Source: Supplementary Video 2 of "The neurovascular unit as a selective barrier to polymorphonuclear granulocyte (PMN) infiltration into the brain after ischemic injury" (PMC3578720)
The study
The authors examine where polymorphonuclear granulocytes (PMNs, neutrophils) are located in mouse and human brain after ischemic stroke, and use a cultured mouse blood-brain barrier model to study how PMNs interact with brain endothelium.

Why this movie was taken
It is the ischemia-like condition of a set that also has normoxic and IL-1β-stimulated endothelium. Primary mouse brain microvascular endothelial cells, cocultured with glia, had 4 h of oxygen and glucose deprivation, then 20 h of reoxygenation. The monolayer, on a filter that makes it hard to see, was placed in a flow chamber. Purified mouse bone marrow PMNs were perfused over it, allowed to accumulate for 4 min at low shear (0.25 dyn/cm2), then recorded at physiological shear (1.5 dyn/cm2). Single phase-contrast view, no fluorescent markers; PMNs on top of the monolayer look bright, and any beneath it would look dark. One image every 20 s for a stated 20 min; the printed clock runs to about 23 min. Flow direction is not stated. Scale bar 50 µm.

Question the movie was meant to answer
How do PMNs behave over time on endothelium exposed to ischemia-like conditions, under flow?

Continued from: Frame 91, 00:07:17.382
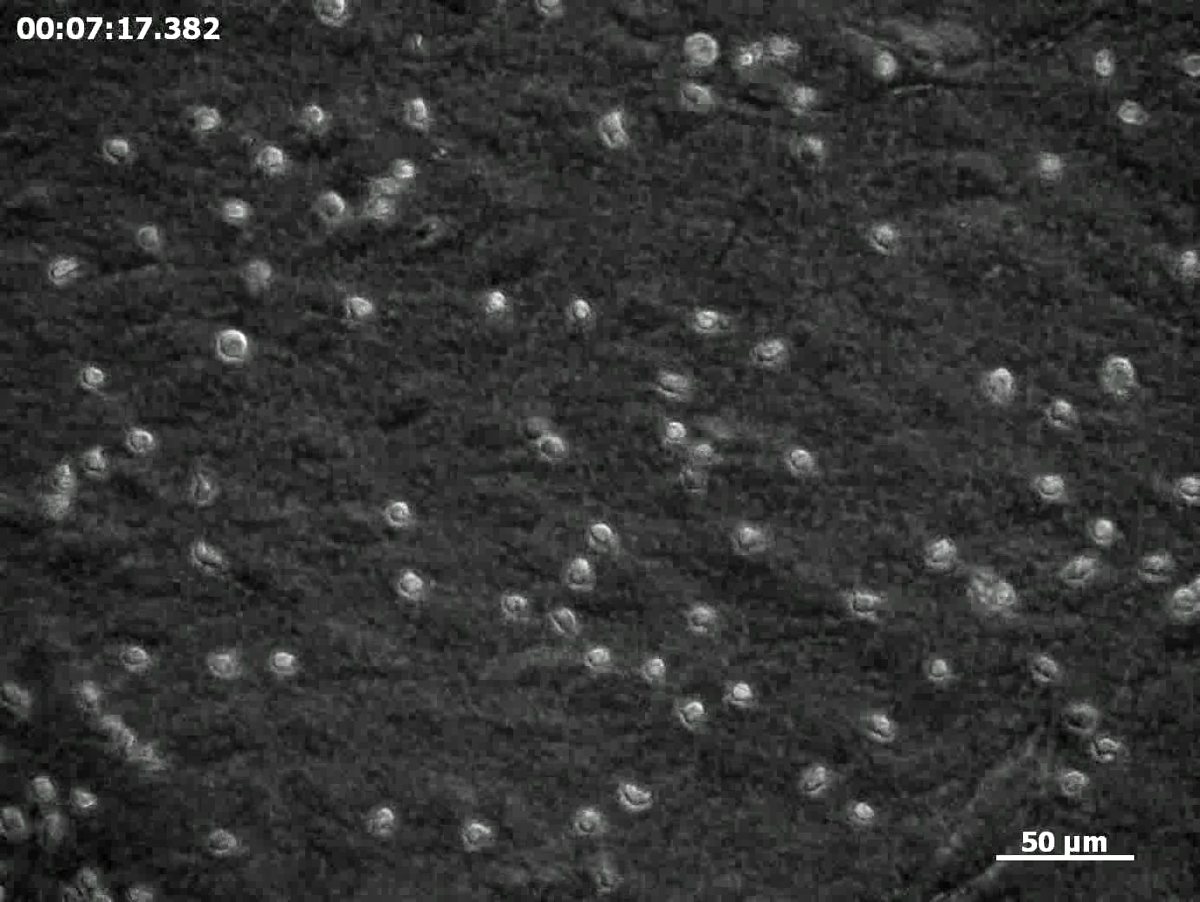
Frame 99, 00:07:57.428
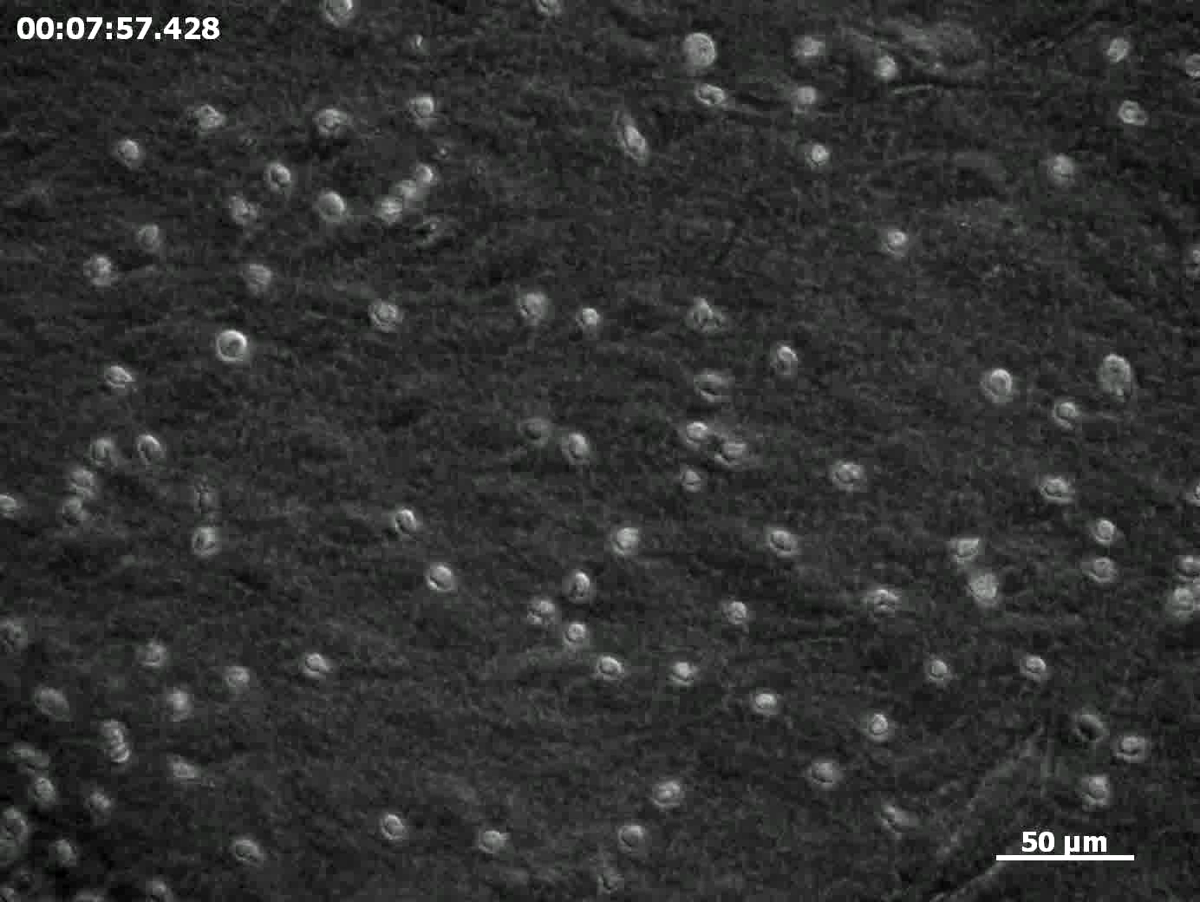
The PMNs keep crawling without losing their grip: most can be followed, and many advance about 5–18 µm in 40 s along the usual drift. Some hold still, including the large round PMN, and one moves several micrometres the other way, so locomotion and anchorage are still regulated cell by cell. Repeated integrin engagement and release, coupled to actin protrusion, probably explains this better than drag alone. One upper PMN stretches obliquely to nearly twice its length, while others become compact after moving.

Contacts continue to turn over. A chain of PMNs separates, and one of two neighbouring cells below the centre disappears within 20 s, probably by detachment, although overlap is possible.

The small dark cell near the centre becomes compact and bright again without moving, which weakens my crossing reading and favours reversible flattening on the luminal surface. Elsewhere, one PMN fades to a faint, granular outline and another beside an endothelial ridge looks dark-centred and dark-edged. Both are worth following, but neither demonstrates crossing.

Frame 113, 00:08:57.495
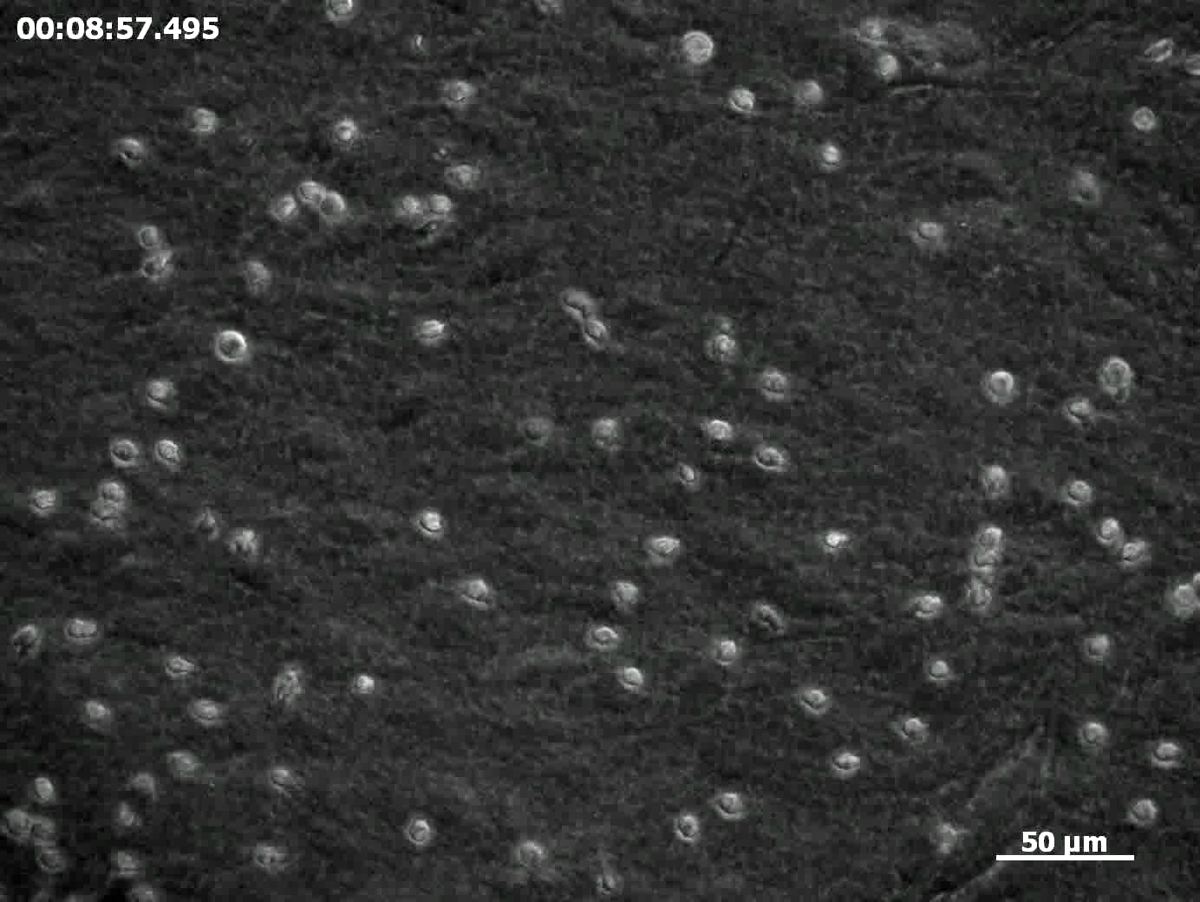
The endothelium still holds most PMNs as they crawl, but a few that had changed shape now let go. Many advance 5–20 µm along the usual drift within the minute, while several large round cells, immobile throughout, stay anchored. The obliquely stretched upper PMN is gone within 20 s, so I should read that stretch as a cell losing its hold, not as progress in crawling. Another PMN right of centre turns small and bright, then disappears, probably because rounding up reduces its integrin contact area. One cell moves about 9, 13 and then 30 µm in successive steps, suggesting slipping, or replacement at the last step.

PMNs meet and part as before: a trio forms in the upper left, while a central pair separates.

The dark-centred PMN beside the ridge is bright again, which weakens that crossing candidate. The faint, granular PMN remains faint but appears to shift about 10 µm, and a crawler below the centre dims and darkens. Crossing remains undemonstrated; both could simply be flattened.

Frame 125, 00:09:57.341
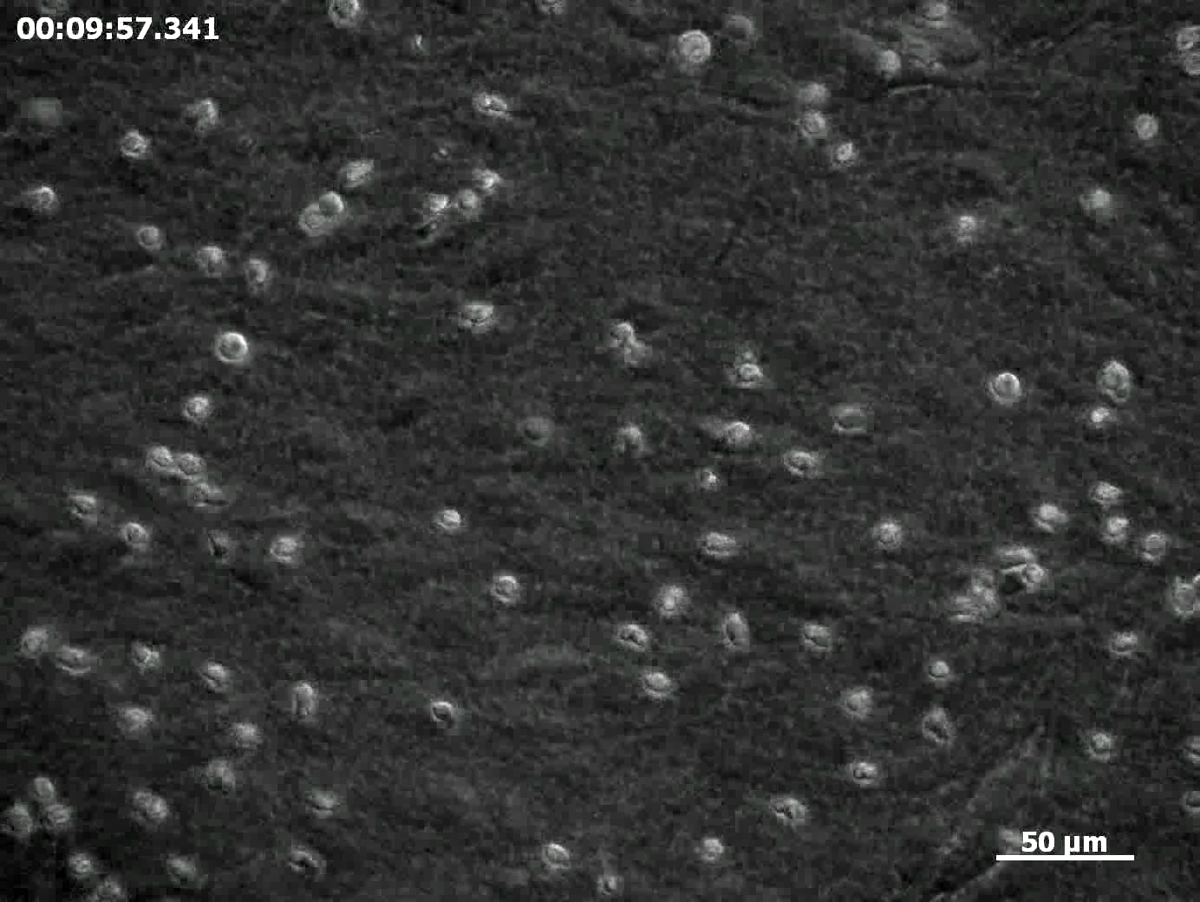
The endothelium still anchors most PMNs while they crawl, and their adhesion stays dynamic. Most neighbours advance about 6–20 µm over the minute along the usual drift, yet several large round PMNs stay put under the same flow, so adhesion strength probably differs from cell to cell. One small bright PMN in the lower left covers about 16 µm in the first 20 s, then slows to about 7 µm per step, as if slipping and then regaining its grip. At least two other PMNs vanish, while a newcomer arrives near the left edge.

Contacts keep rearranging: the upper-left trio loses a member, and a chain on the right fans out and meets a neighbour.

The dimmed crawler below the centre moves about 18 µm and brightens, so flattening on the luminal surface explains it better than crossing. The right cluster, as it opens, shows a dark patch between its cells; the same place was equally dark before these PMNs gathered, so this is a feature of the endothelium or filter. A small PMN at left turns narrow and dark, which overlap or flattening could explain; crossing remains undemonstrated.

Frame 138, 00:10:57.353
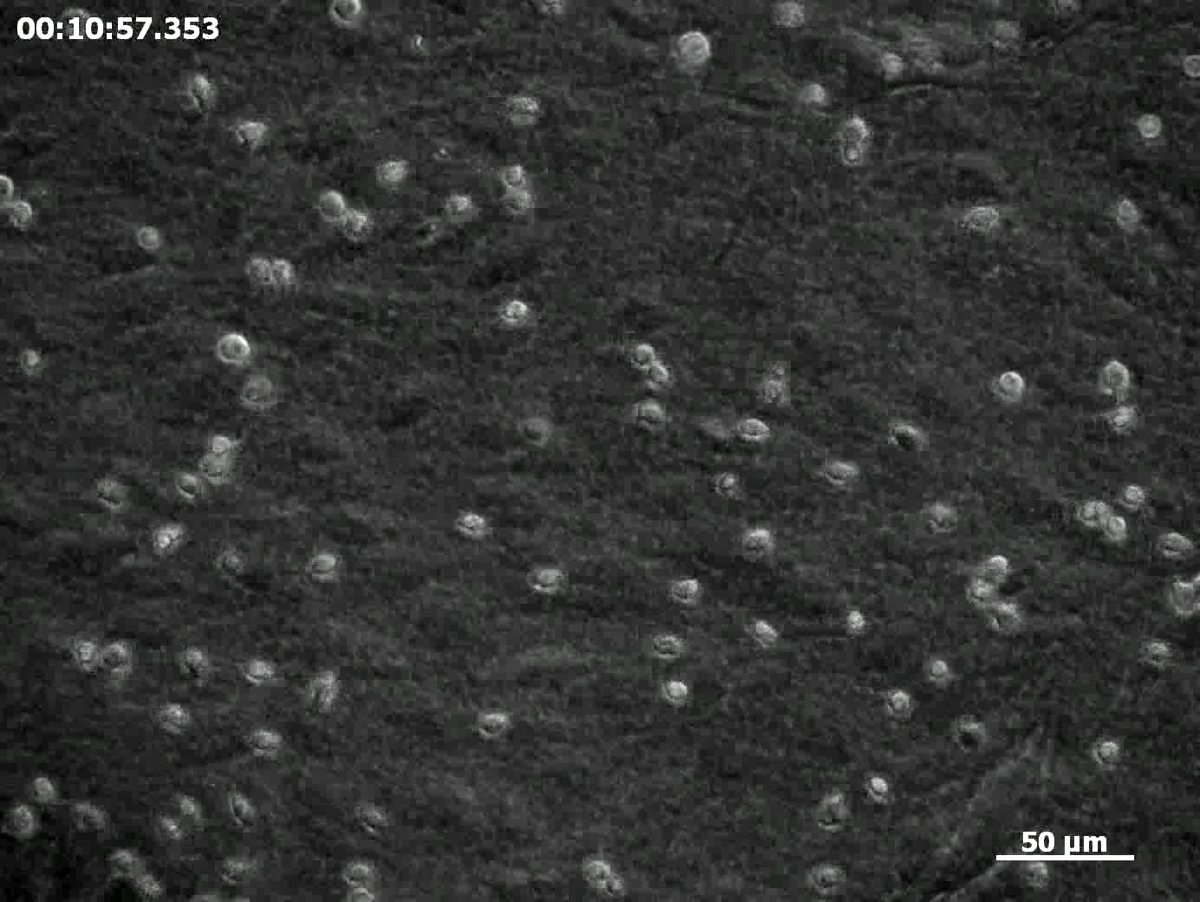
The PMNs keep crawling while gripping the endothelium. Most advance about 7–19 µm along the usual drift, while several large round cells still do not move. One PMN at the left edge goes about 9 µm the other way in steps, which suggests active crawling, since drag should not carry it against its neighbours. Another works its way past an anchored round PMN.

Contacts still turn over: two pairs in the upper left form as another opens up. The right cluster also breaks apart, and one departing PMN disappears within 20 s, probably detached. The dark patch there stays fixed and unchanged as the cells rearrange, as expected of an endothelial or filter feature and not of a crossed PMN.

The narrow, dark PMN at left becomes a pale, rounded outline after shifting several micrometres, favouring shape change over crossing. Two crawlers on the right now have dark centres. They deserve following, but earlier ones brightened again.

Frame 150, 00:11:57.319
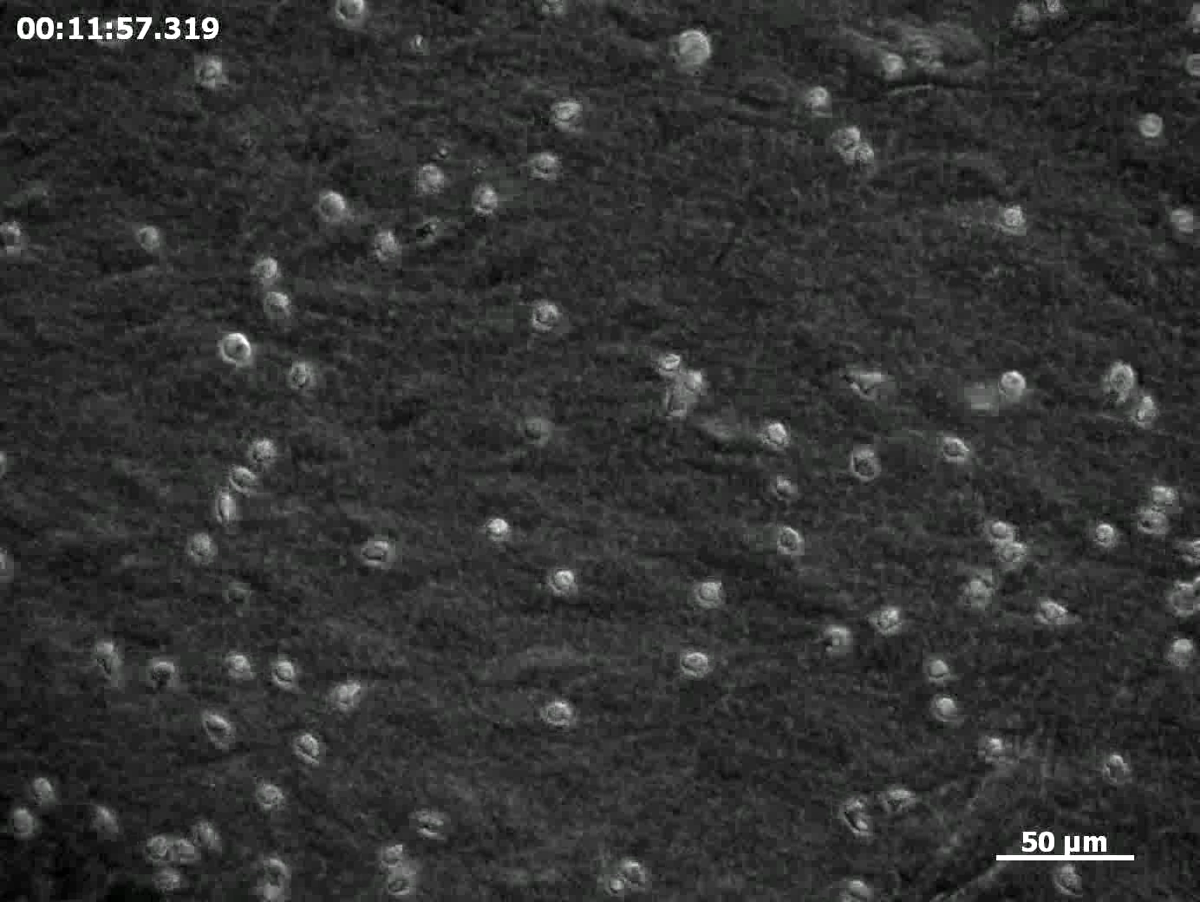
The PMNs keep crawling on a firm but renewable grip, and flow occasionally strips one away. Most travel about 8–20 µm along the usual drift, while several large round cells stay anchored. Near the left edge, a large round PMN seems to advance about 12 µm, jump about 50 µm past a stationary neighbour, then disappear. Rolling or slipping before detachment probably explains this, although replacement is possible at this sampling.

Contacts are exchanged as cells move. In the right cluster one member leaves and a crawler arrives, while three central PMNs gather. An upper-left pair loses a partner, probably by detachment.

Both dark-centred crawlers on the right become bright-centred again while moving, supporting reversible flattening or a changing optical profile on the luminal surface over crossing. A small dark-edged body in the upper left stays fixed as crawlers pass. It has been there since the first frame, so it is debris, an endothelial feature or something already in place, not a PMN crossing during this recording; crossing remains undemonstrated.

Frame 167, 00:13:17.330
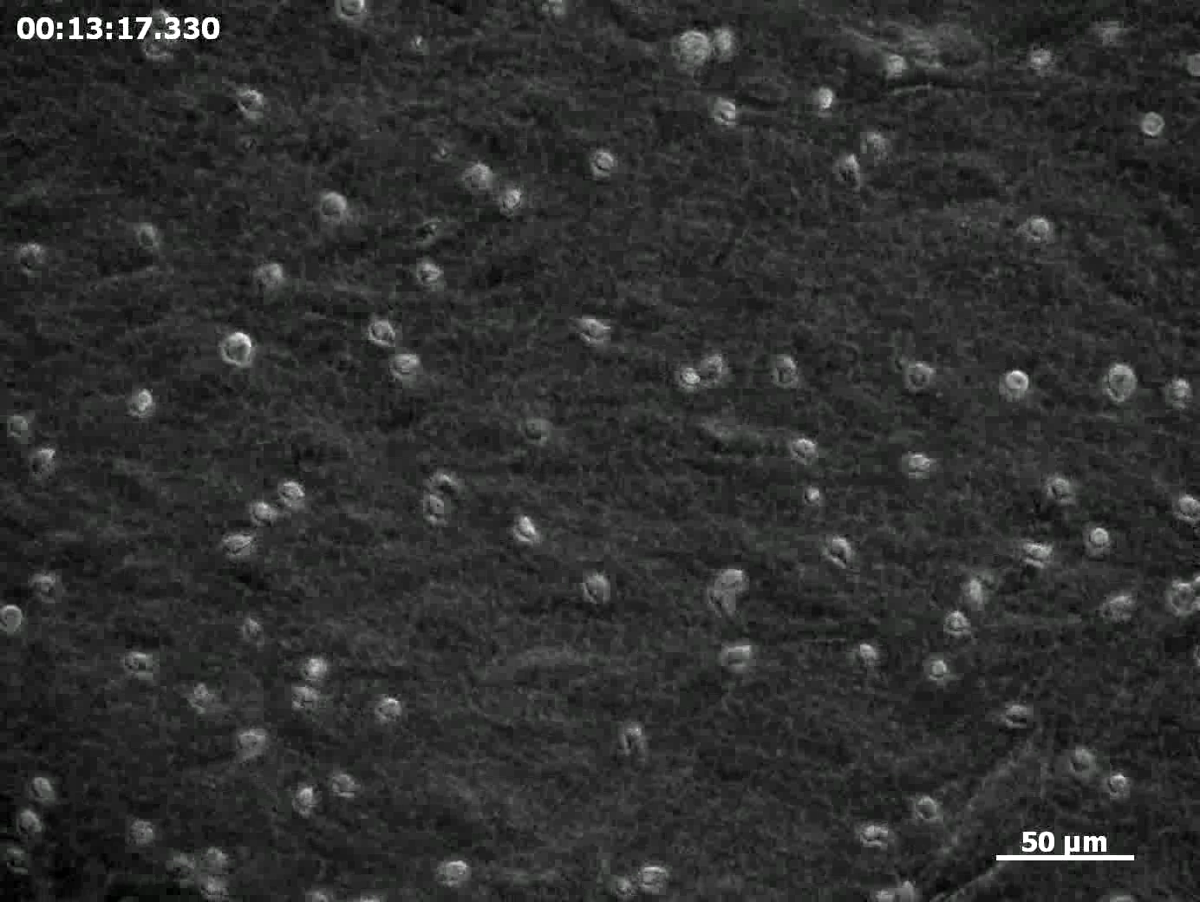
The PMNs keep crawling on an adhesive grip that differs widely from cell to cell. Most advance about 10–40 µm along the usual drift over 80 s, while several large round cells stay anchored, probably because their integrin bonds hold firmly without being recycled into locomotion. Recruitment continues at a low level: a newcomer settles beside an anchored PMN near the top and another arrives at left.

Contacts remain temporary. Two lower-left PMNs merge into one outline and part within about 40 s, and the central trio loses a member. A four-cell chain at left drops to three as a PMN appears about 55 µm down the drift beside another crawler, which could be slipping and recapture or simple replacement.

One lower-left PMN becomes dark-centred, stretches, then turns compact and bright, again favouring reversible shape change over crossing. The dark-edged upper-left body stays fixed, so debris or an endothelial feature remains possible; crossing is still undemonstrated.

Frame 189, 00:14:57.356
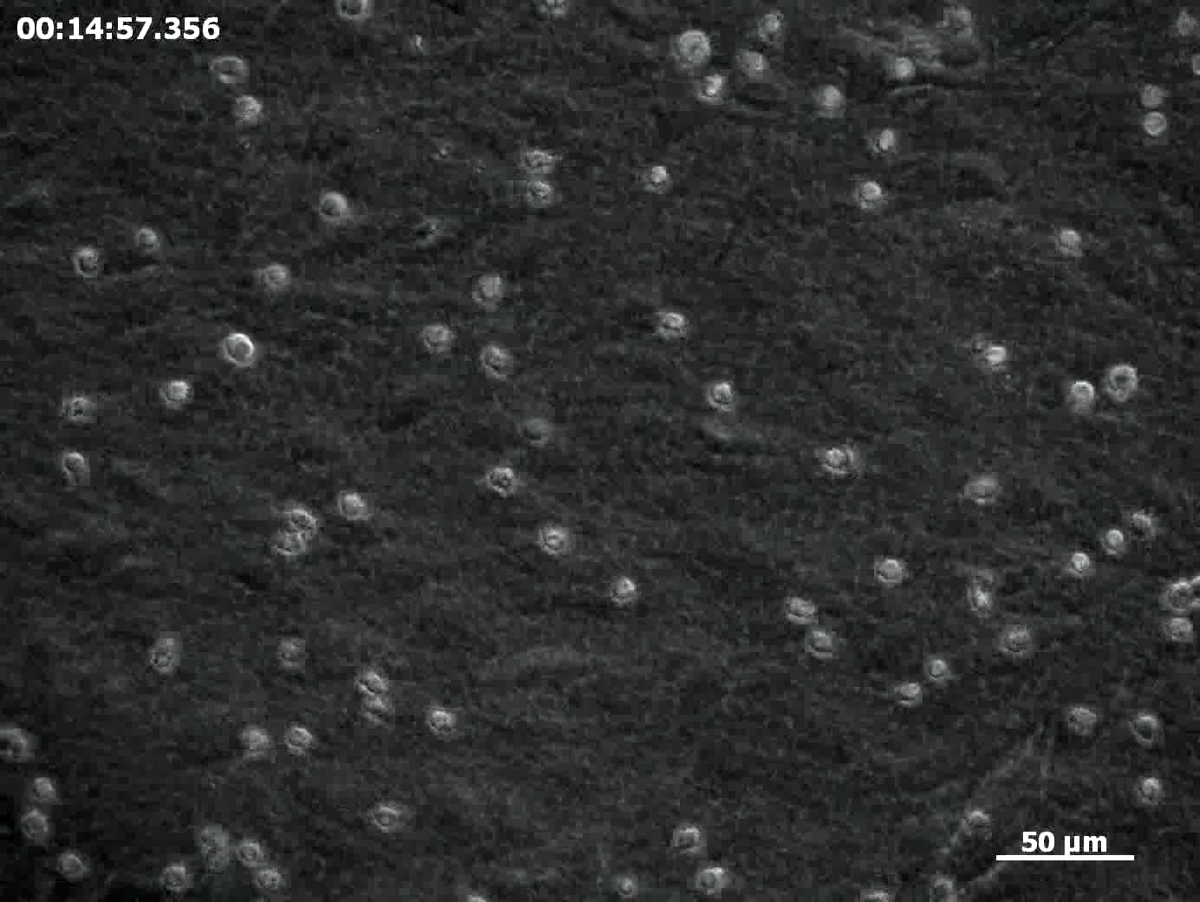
The PMNs remain in steady crawling with the same uneven grip, but losses now outpace arrivals slightly. Many advance about 10–30 µm along the usual drift in 100 s, while the large round cells and a smaller PMN at lower right stay anchored beside moving neighbours. One PMN below the centre crawls about 40 µm obliquely, mostly across the drift, in successive short steps. That path is hard to explain by drag and is the best sign yet of self-driven migration. Another, right of centre, stretches across the drift, realigns along it and then becomes compact, as expected if actin protrusion alternates with rear retraction.

A large two-lobed body resolves into two PMNs and briefly forms a chain of three, which then loses a member. Elsewhere two PMNs merge outlines.

One PMN right of centre dims, then vanishes within 20 s. Detachment is the likeliest reading, since no dark cell remains there. The dark-edged upper-left body is unchanged; crossing remains undemonstrated.

